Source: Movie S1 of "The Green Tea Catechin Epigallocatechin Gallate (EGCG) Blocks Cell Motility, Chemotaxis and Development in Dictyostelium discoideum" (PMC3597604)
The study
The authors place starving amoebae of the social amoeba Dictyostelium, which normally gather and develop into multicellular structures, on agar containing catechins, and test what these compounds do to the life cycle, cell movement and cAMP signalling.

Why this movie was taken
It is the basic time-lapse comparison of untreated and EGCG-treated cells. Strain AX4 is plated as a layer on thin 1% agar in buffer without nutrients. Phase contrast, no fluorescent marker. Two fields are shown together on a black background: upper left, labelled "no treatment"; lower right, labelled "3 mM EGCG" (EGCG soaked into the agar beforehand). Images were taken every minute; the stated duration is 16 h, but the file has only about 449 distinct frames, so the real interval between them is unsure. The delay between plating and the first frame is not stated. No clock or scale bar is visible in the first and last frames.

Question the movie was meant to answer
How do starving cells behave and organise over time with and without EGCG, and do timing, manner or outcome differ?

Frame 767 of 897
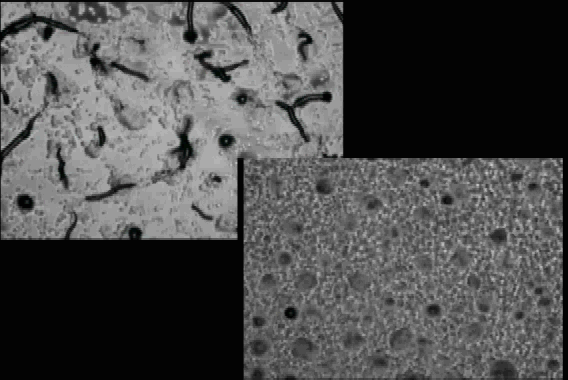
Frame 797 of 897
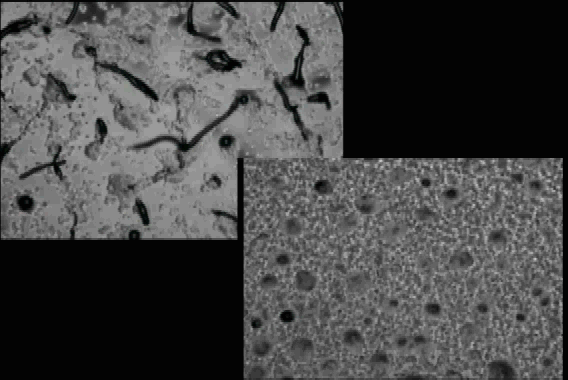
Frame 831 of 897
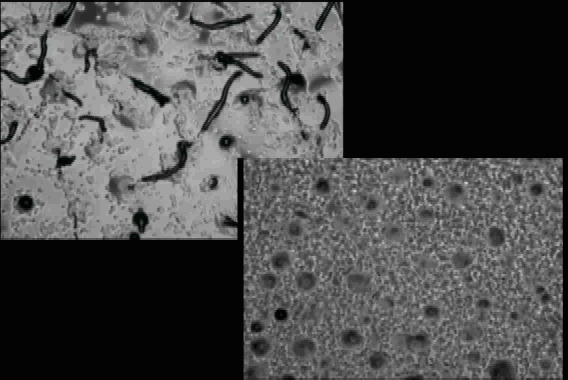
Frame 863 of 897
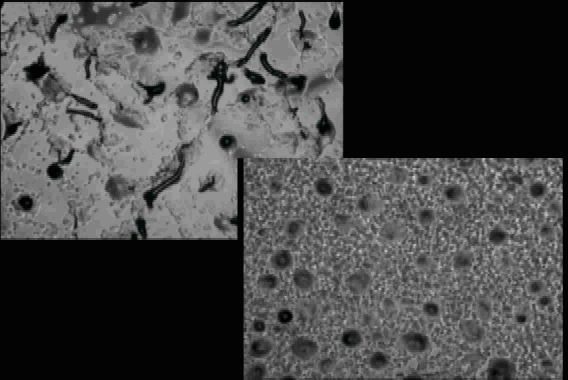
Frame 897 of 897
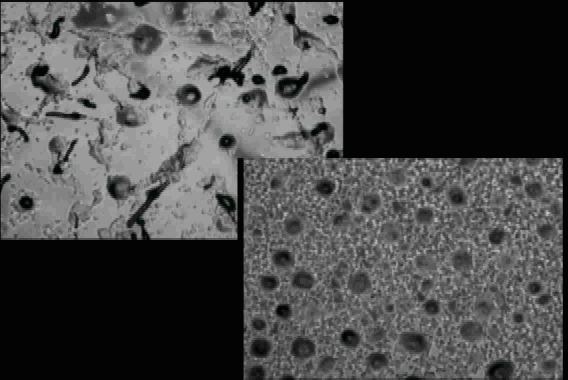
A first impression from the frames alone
EGCG foci compact again across the field late in the movie. Many treated foci are ring-like around frames 257-343, become paler, flatter-looking discs around frames 530-770, then thicken again by 845-897. Foci far apart darken in the same interval, and several regain a dark rim around a pale centre, like the first aggregates. The arrest may therefore be partly reversible with time. EGCG is known to oxidise in neutral aqueous solution, so its activity in the agar could be falling, but this is inference. Slow development or adaptation to the drug are alternatives. The movie ends during the change, so it cannot show whether tips would follow.

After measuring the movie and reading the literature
Drug-stalled amoeba clumps thicken again late
In one filmed field, most of the strong amoeba clumps held up by a green-tea compound (23 of 31) darken again in the film's last two hours or so, after the field as a whole had faded; why they do so was not tested.

Three limits come first. The clumps do not compact: dark area grew in 22 of 31 strong clumps. The same clumps were not followed through both fading and return. And no file allows the cause to be tested.

What is seen: on 3 mM EGCG, starving Dictyostelium form many small clumps without streams. Against the local cell layer, contrast across the field weakens between about frames 450 and 700 and exceeds its earlier peak by 897. Of 31 strong clumps picked at the midpoint, 23 darken and 5 lighten between frames 763 and 891; in a wider set, 31 of 46 darken and 9 lighten. Random layer positions stay flat (n=180). In the upper right, only 3 of 5 strong clumps darken. A less strict set followed forward shows no net change, 26 against 27 of 60, so the result belongs to clear clumps, not every dark spot. Layer texture rises slightly, so a small optical share remains possible.

Other EGCG movies: the fade and return appears in 0 of 2. Late separation into round aggregates is clear in the FRET movie between about 12 and 14.3 h, with a thresholded mask; there the aggregates shrink, whereas here they widen. The dark-field movie is mixed: spots shrink but also dim, and do not become rounder.

Cause, inferred: slow, incomplete development with the drug present is my preferred account, at about 60%. Genes are delayed by 4-6 h, and late genes appear at 14-18 h, around the time of the darkening. Cells with a cAMP head start form dark round mounds on EGCG. But delay alone does not explain why early dark clumps faded first. Loss of EGCG is weaker: the agar was soaked 18-36 h beforehand, millimolar EGCG lost about 11-20% in two days in water, and no fingers are seen at 24-36 h, although 1 mM permits slugs. The EGCG field's steady dimming could be browning, so loss is not excluded. Adaptation is inseparable from delay.

The paper already displays the outcome: Figure 2 has pale discs at 10.8 h and larger, darker, tipless ones at 16.0 h, about an hour after the movie ends by eye-matched timing. It also reports slow coalescence and recovery off the drug. Left unreported is the count and the fading and return, from one field. Interest is low.

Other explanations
1. Falling EGCG activity in the agar, about 15%, untested. For: EGCG autoxidises; the EGCG field's mean brightness falls 133 to 95 from frame 201 to 897 while the control's does not, possibly browning, possibly exposure or cell layer. Against: agar was already soaked 18-36 h; in one study 2 mg/ml fell about 11-20% in 48 h in water, not in KK2 agar with cells; no fingers in the 24-36 h panels, although 1 mM allows slugs and fruiting bodies.
2. Adaptation of cells, about 10%, untested and not separable from delay.
3. Optical change at the foci only (refraction, tilt, partial focus), about 15%. For: phase density is not height, and layer texture rises a little. Against: 180 null positions stay flat, and dark area widens.
Recruitment of left-behind cells or fusion of neighbours is compatible with 1, 2 or delay; larger area and darkness favour it over contraction, but cells were not followed.

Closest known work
Nearest: PMC3597604 (source, opened). Same experiment; Figure 2 displays the late state and the text reports delay, slow coalescence and reversal on removal. Left as new: a count of late re-darkening and the description of the fade and return, in one field. PMC6592521 (opened in passages): tert knockout aggregates about 8 h late, then makes small mounds and fruiting bodies; similar delay, genetic, no fade and return in the passages read. PMC3783435 (opened in passages): dhkD knockout makes moving mounds that rarely form a tip; no late re-thickening in the passages read. PMC6225204 (opened in passages): mM-range EGCG fairly stable over 48 h in water. PMC8706847 (opened in passages): EGCG instability in general. PMC6478855 (abstract only): cAMP waves persist in mounds.

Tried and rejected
One-way tracking of low-threshold foci: contradictory, biased; replaced by mid-frame selection. Whole-layer focus or exposure drift: not supported by null positions and spectrum, though small layer changes remain. Ring metric: insensitive. Computed registration of Figure 2: a check found no figure files and gave no output, so matched by eye. A check gave no output and was rerun as a check. Polyphenol and Dictyostelium search: nothing closer.

